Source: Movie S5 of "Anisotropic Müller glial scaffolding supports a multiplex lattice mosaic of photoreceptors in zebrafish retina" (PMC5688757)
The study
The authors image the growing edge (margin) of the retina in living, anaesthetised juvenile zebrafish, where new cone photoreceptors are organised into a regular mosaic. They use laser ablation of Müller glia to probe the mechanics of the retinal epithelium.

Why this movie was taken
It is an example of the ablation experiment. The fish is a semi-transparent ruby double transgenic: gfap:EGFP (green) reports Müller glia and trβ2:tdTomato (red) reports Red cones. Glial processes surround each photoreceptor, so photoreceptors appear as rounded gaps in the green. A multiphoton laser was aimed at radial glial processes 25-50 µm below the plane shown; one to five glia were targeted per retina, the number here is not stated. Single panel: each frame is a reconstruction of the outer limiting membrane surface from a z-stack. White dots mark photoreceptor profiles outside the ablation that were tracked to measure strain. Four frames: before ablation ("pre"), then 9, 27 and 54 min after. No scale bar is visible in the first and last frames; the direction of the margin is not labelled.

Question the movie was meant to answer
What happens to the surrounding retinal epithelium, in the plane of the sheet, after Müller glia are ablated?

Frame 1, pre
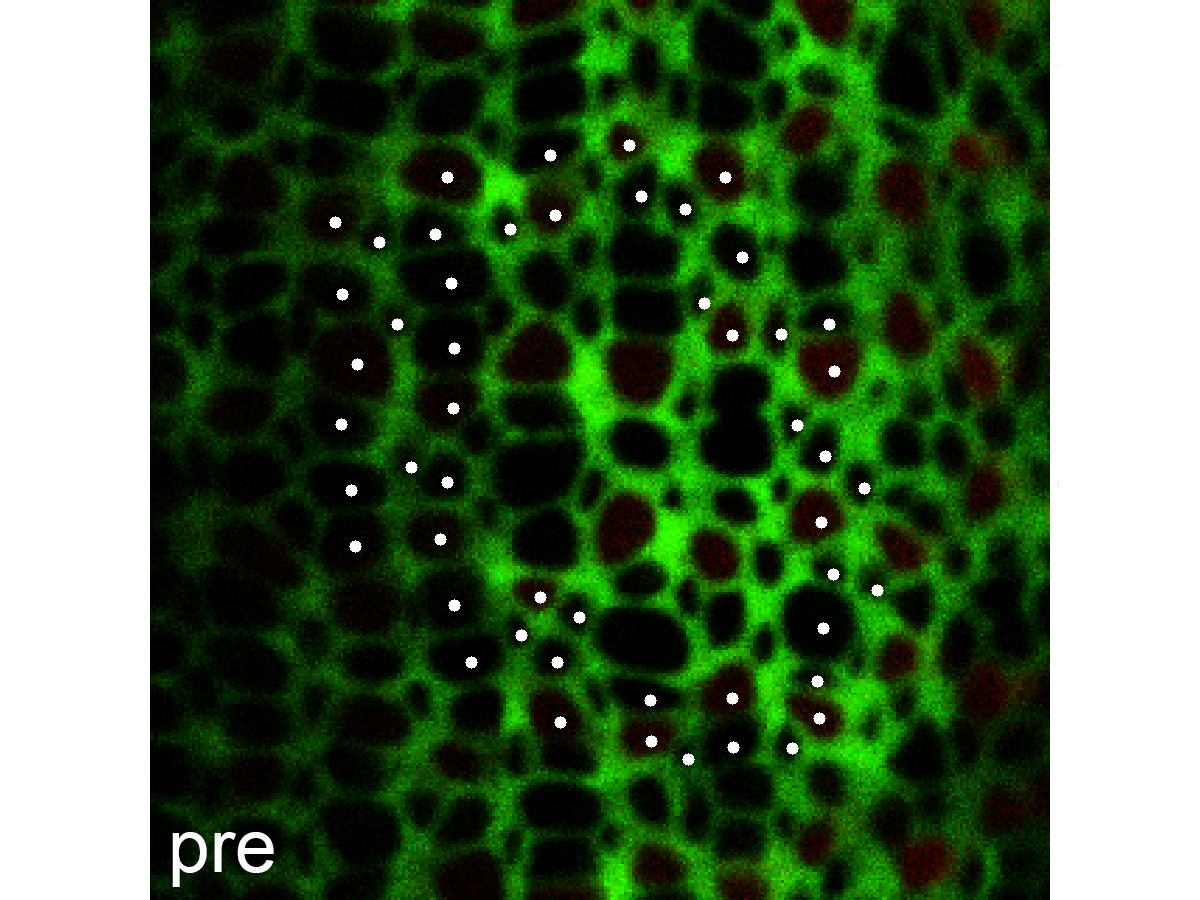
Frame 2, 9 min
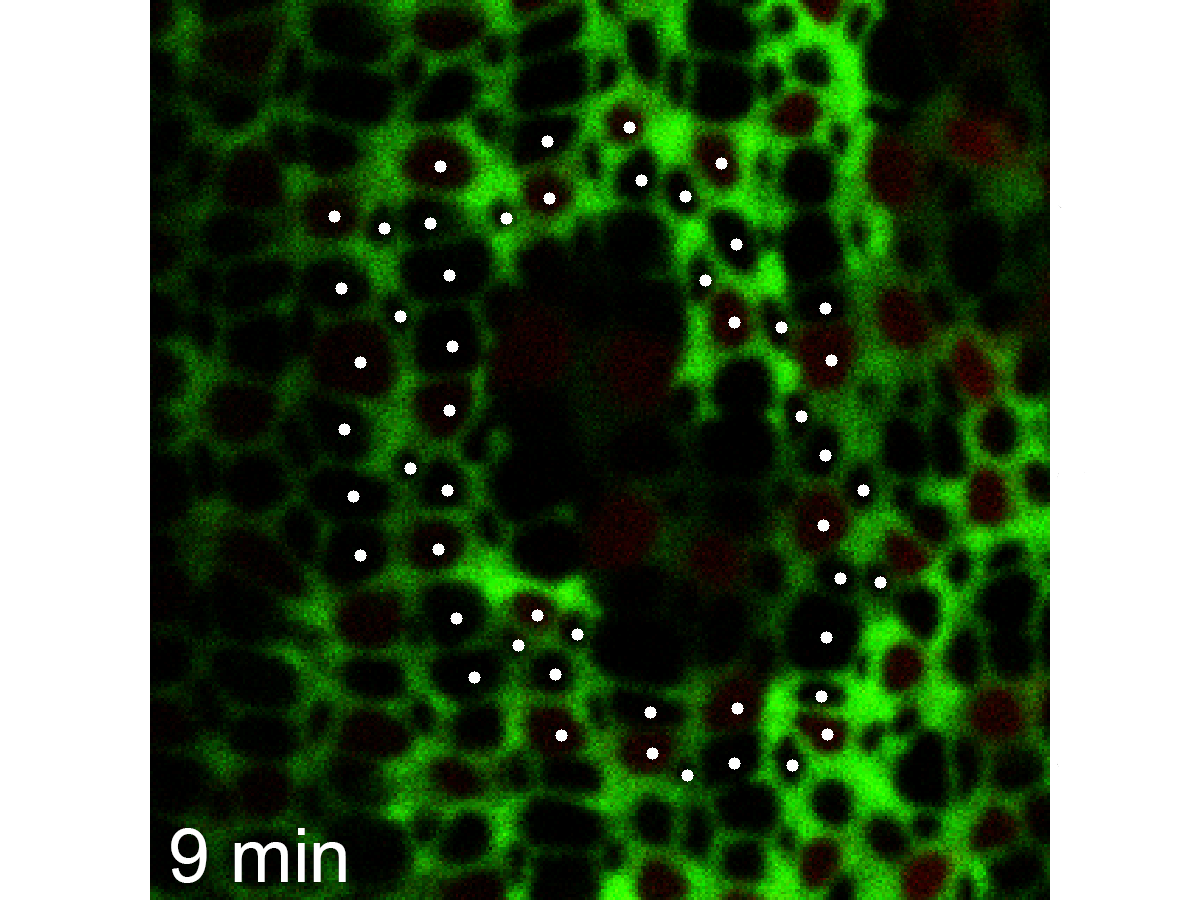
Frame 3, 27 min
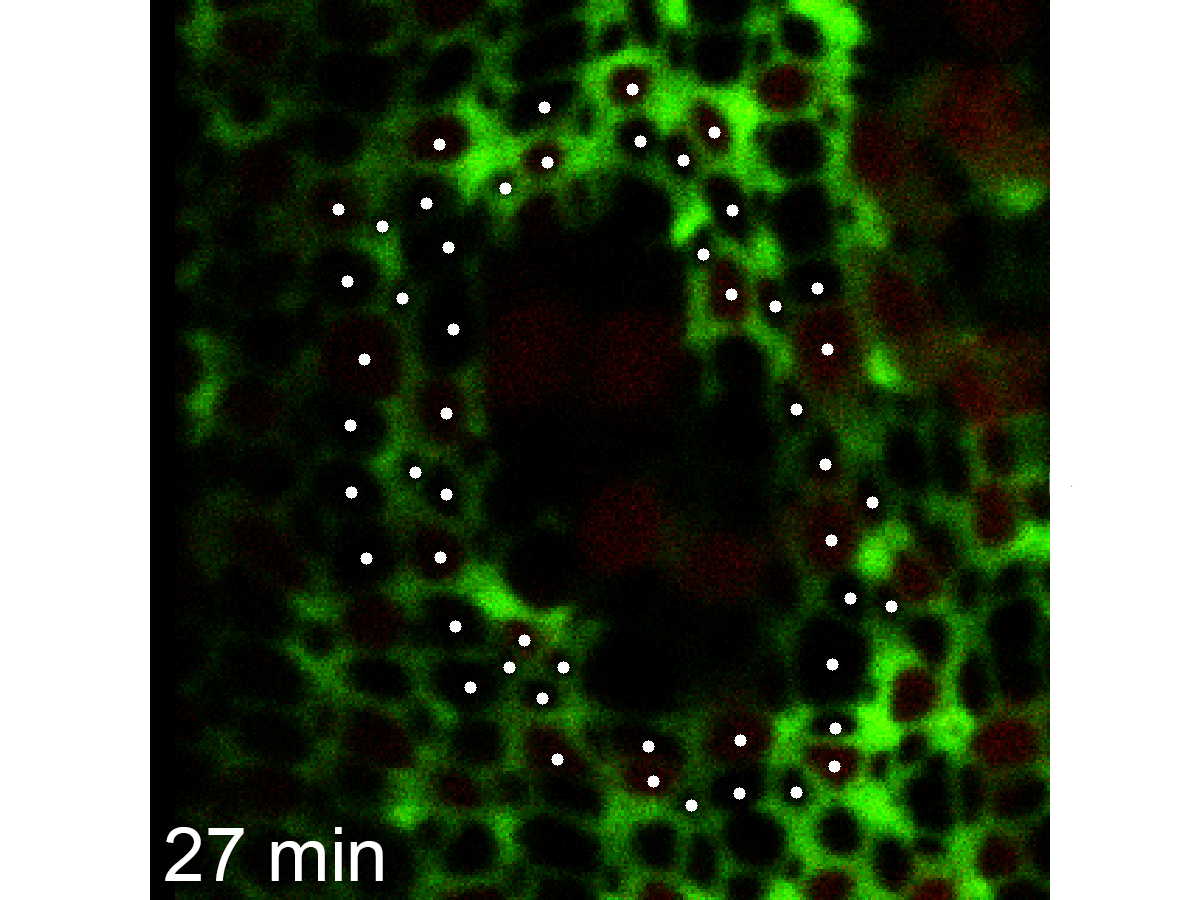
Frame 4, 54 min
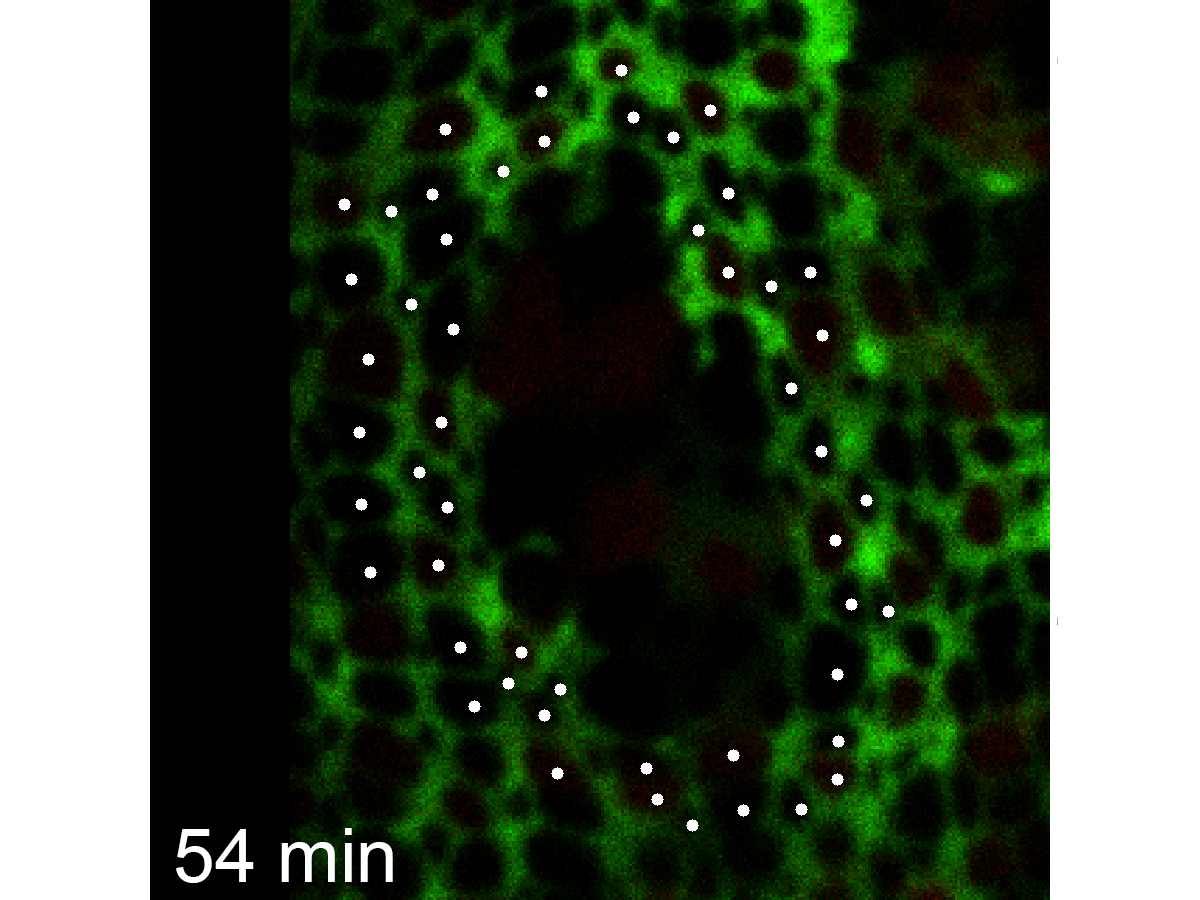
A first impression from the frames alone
A patch already elongated along the columns opens along its long axis rather than across it. At 9 min the EGFP-free patch is roughly twice as long along the columns as it is wide, yet later growth is mostly lengthwise. Established mechanics: an elongated hole in an isotropically tense elastic sheet opens most across its short axis. The geometry alone should therefore favour widening, so lengthening suggests either stronger anisotropy than the ring strain implies (inference) or that the patch does not behave as a traction-free hole because photoreceptors and junctions inside still carry load across the columns. The notes infer anisotropy but do not use the patch shape.

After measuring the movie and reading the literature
Tissue well beyond the glial hole also lengthens
In one fish retina, nine minutes after supporting glia were killed, tissue well away from the hole had also lengthened along the cone columns, so the lengthening of the hole and its surroundings cannot be read simply as a local hole springing open; why the wider field lengthened is untested.

Müller glia wrap every photoreceptor at the outer limiting membrane, and killing a few opens an EGFP-free patch. The first reader noted that the patch is about twice as long as wide at 9 min and then mainly lengthens, although geometry should favour widening. This is one retina in one movie. Control stacks and differently oriented lesions were unavailable, so causes remain untested.

The lengthening is real and is the paper's stated result. Ring stretch is 1.00/1.06, 1.00/1.18 and 0.99/1.25 (x/y), as in Fig. 6. The patch is about 2:1, but its long axis lies 30 degrees off the columns at 9 min and 22 degrees at 54 min. Its outline depends on threshold, and its row width also grew between 9 and 27 min.

The slant matters. An isotropically tense sheet with this outline should open about 1.4 times more across than along the columns, not the 5 times of an aligned ellipse. Isotropic local opening still fails, because the observed strain is lengthwise. The reader's argument thus has the right sign and a much smaller size.

The new measurement is farther out. At 9 min, lengthwise strain exceeded a local-hole prediction in 4 of 4 outer regions, by cell matching and by block matching with or without pre-stretching. By cells, extension is definite in 3 of 4; above the patch, zero is not excluded. At 27 min the evidence is mixed: the poles no longer extend, and the far left by block matching equals the hole prediction. At 54 min too little tissue is left in frame.

What stretches the wider field? Controls lengthen too, but the fitted 9 min background, 3-4%, exceeds all 6 early control points, so drift alone is an unlikely main cause then; it could explain more at 27 min. A simulated lesion wider than the EGFP loss, with tension three times higher along the columns, gives outer strains close to those seen, whereas isotropic tension does not. That favours the paper's anisotropic tension acting through a wider lesion, and Fig. S7 shows one untargeted glial cell lost. It is not a perfect match: fitted our way, that world gives a local ratio of 2.5 against the observed 1.1-1.6, and wider lesions fit later dots less well.

The stress ratio therefore cannot be fixed from this movie: it runs from about 1.1 to 6 with the assumptions. Nor can we tell whether photoreceptors bridge the patch, because soft and empty patches fit alike.

Inferring stress from opening shape is established (PMC5371431, PMC8133777). What is left is a caution, with one example: an affine ring fit does not separate local opening from a broader stretch. Far-field strain in the control stacks would settle drift; oriented lesions would settle geometry.

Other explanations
R1 Wider mechanical lesion plus anisotropic tension. For: simulation above; enlarging the patch 200 px cuts hole-only field rms 4.15 to 2.88 at 9 min, Sy/Sx about 5; Fig. S7 shows an untargeted glial cell lost. Against: that simulated world, fitted our way, returns Sy/Sx 2.5, not the observed 1.1-1.6; for 27 and 54 min dots the enlargement fits worse (9.51 vs 8.57; 12.15 vs 11.20). About 50%.
R2 Control-like drift of the imaged field. For: controls also lengthen. Against: fitted background at 9 min (0.034-0.043) exceeds all 6 early control points (about 1.00-1.03; 1.016 at 9 min, by eye). At 15-24 min controls reach about 1.02-1.08, comparable with the 27 min background (0.067-0.098). No control at 54 min. Main cause about 25%.
R3 The paper's reading, tension along the columns. Supported across 8 vs 6 retinas (y p=0.0008, x p=0.11) and compatible with R1. Likely about 75%; a purely local hole in this movie about 10-15%.
R4 Patch is not traction-free (reader's second option). Free and 0.3-stiffness patches fit alike (3.99 vs 3.89 px dots); Red cones persist. Undecided; load-bearing alone does not give lengthening in the model.
R5 Anisotropic stiffness. Fits alike; changes Sy/Sx; does not create the background.
R6 Tilt: the paper corrected tilt and its values match the uncorrected dots. Slow-axis eye drift untested.

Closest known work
Nearest: PMC5688757 (source, opened in passages): same movie and lengthening. Left as new: the patch is slanted, and the far field lengthens at 9 min in this one retina.
PMC5371431 (opened in passages; C. elegans): infers biaxial stress from elliptical opening of oriented cuts in an elastic plane; same principle, designed cuts, different tissue.
PMC8133777 (opened in passages; fly wing disc): circular cuts, final ellipse shape gives stress; avoids initial-shape bias.
PMC3426565 (opened in passages): anisotropic-stress model for zebrafish cones; no ablation seen in the passages read.
Eight searches (16-18, 21-23, 31) gave no lesion-shape correction for glial ablation; absence from title/abstract search is weak evidence.

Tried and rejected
Raw EGFP threshold leaked into neighbouring profiles, replaced by loss relative to pre (15). Aligned 2:1 ellipse rejected as a stand-in for the slanted patch (19). My earlier claims that the anisotropy is milder than ring strain suggests, and that drift was about 50% likely as the main cause, are withdrawn: the ratio depends on lesion size (24) and the background exceeds early controls (35). Tracker bias from pre-stretching excluded by unwarped tracking (32). Two-component fits with a 400 px wider lesion are degenerate (negative stresses, 24). Not tested: viscoelasticity, curvature, scan drift. Fig. 6 values are read by eye.

